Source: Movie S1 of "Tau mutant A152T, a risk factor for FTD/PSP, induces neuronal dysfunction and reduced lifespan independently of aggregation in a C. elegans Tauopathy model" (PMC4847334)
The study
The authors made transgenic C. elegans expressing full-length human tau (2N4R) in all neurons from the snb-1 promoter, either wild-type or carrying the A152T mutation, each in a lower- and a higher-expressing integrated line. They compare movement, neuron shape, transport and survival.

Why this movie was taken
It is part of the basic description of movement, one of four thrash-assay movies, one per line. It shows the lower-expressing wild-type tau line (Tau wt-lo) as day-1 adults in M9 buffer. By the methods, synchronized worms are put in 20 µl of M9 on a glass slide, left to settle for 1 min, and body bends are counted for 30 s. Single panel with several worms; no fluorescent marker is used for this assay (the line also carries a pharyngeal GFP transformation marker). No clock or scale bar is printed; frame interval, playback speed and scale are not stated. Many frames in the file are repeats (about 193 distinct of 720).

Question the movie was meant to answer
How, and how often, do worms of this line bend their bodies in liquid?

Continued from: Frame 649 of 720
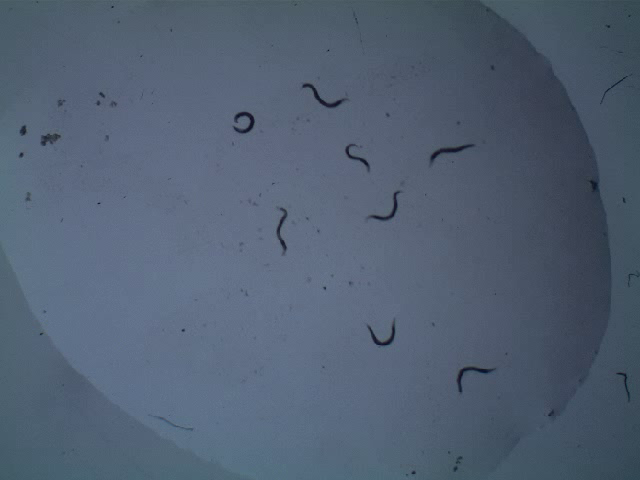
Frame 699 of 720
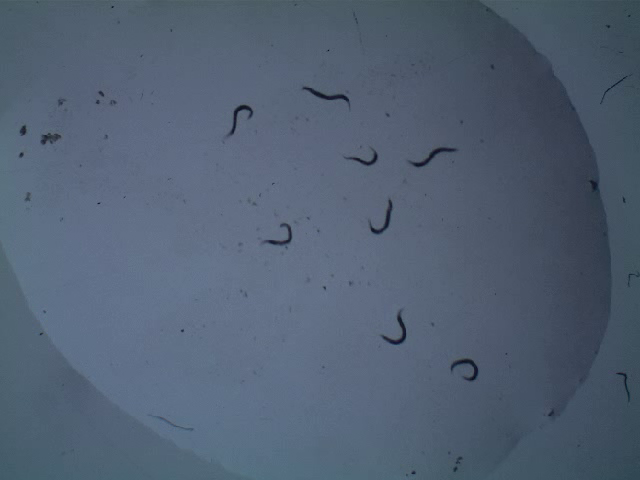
The motor circuit runs full alternation in most worms, and an animal that recently coiled can rejoin them. The worm below the smallest one, which had only just managed a bend to its other side, now repeatedly swaps between opposite curves without closing, so opposing drive arrives in time there again. The upper-left worm frees one end of its ring, opens to an S, then bends deeply again but stops short of closure.

The lowest worm, bending freely until now, deepens an arch into a tight coil, holds it while its neighbours change sides, then opens to an S and curls almost closed again, apparently toward the same side. As in other animals here, the coil-side drive probably eased before opposing drive took over the whole body.

The top worm's bends flatten to a nearly straight body with one hooked end, so its drive is weak but not absent. The worm left of centre alternates small bends before one end hooks deeply. Tau's role remains untested.

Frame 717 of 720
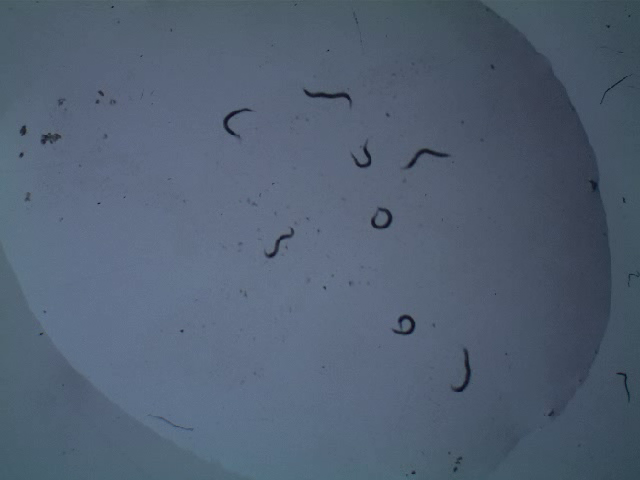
The motor circuit ends the movie as it began, with coiling and alternating bends side by side. The worm below the smallest one deepens a J through a U into a ring and holds it, so the restored alternation in my last note was only temporary. The worm next to the lowest one reverses its upper end, then that new hook grows quickly into a coil, again fitting late termination of a bend. The lowest worm opens its tight ring through an S before hooking again.

The relay still works elsewhere: in the upper-left worm a bend travels from the lower to the upper end as the next one follows behind, and the upper-right worm alternates shallow arches. The smallest worm holds a tightening U, while the top worm barely bends.

Across the movie these worms kept strong, reversible bending, but all eight coiled at some point. Motor neuron timing is my best guess. A rate, and tau's contribution, need a clock and non-tau controls.

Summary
C. elegans swims by contracting body-wall muscle on one side while relaxing the other. Cholinergic and GABAergic motor neurons drive this, and stretch feedback helps relay each bend along the body. No clock is printed, so times are frame numbers. All eight tau-expressing worms were bent at frame 1 and kept bending throughout. Alternation persisted: mid-body bending changed side about 14 to 58 times per worm, least in the top worm and most in the bottom one. Bends also seemed to pass along the body (177–205). From the first frames, worms also wound past an open C into coils, and every animal did so at least once. A closed loop was present in about 4 to 30 percent of each worm's distinct postures, and the longest lasted 13 postures in a row (upper-left worm, 97–151). Coils often opened from one end (177, 529, 565). Some worms resumed alternation, others curled again toward the same side (617). Coils were still forming at 717. Because muscle relaxed and re-engaged repeatedly, fixed paralysis is unlikely. Late or weak opposing motor drive is my best guess, but deep turning or swimming-state changes could contribute.

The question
Partly answered. How they bend is clear: these worms make strong bends to both sides, passing through C, U and S shapes (frames 1, 205, 529), but interrupt this with closed coils (385, lower-right and upper-left worms; 717, two worms). Vigour varies, with the top worm barely bending near 717. How often is answered only per clip: a median of about 43 visible side changes per worm. With about 161 distinct postures, unevenly spaced, fast bends could be missed, so this is approximate and cannot be turned into bends per 30 s without the playback speed. The sister movies of similar frame number give a ranking: about 4 to 26 side changes per worm in the higher wild-type line, 0 to 2 in the lower A152T line and 0 to 8 in the higher one, where many worms stay coiled. So this line is the most active of the four, if the clips play at the same speed. Whether low-level wild-type tau itself slows or distorts bending still needs non-transgenic worms, which none of the thrash movies shows.

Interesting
First, coiling is episodic and seems able to form on either side in one animal (lower-right worm, 335–385). Closed loops are rare in wild-type worms (PMC4595081) and deep turns are mostly ventral (PMC5030097), both from other settings, so this could mean bends are ended late, not a fixed dorsal or ventral bias. I am confident about the episodes, less about the sides, since worms may roll. Score coils in non-transgenic siblings at high frame rate, then image calcium in motor neurons and muscle.

Second, coils often release from one end before alternation returns, sometimes with renewed same-side curling (529, 617). Ending a coil and recruiting the opposite side may be separate steps. Moderately sure. Use the pharyngeal GFP to identify the head, and briefly activate GABAergic neurons optogenetically during coils.

Third, some worms switch to small, short-wave bends (top worm, 385; worm left of centre, 295). This might be a shift toward a crawling-like gait, but out-of-plane rolling is possible, so I am unsure. Measure wavelength and frequency together, and test with dopamine or serotonin mutants.

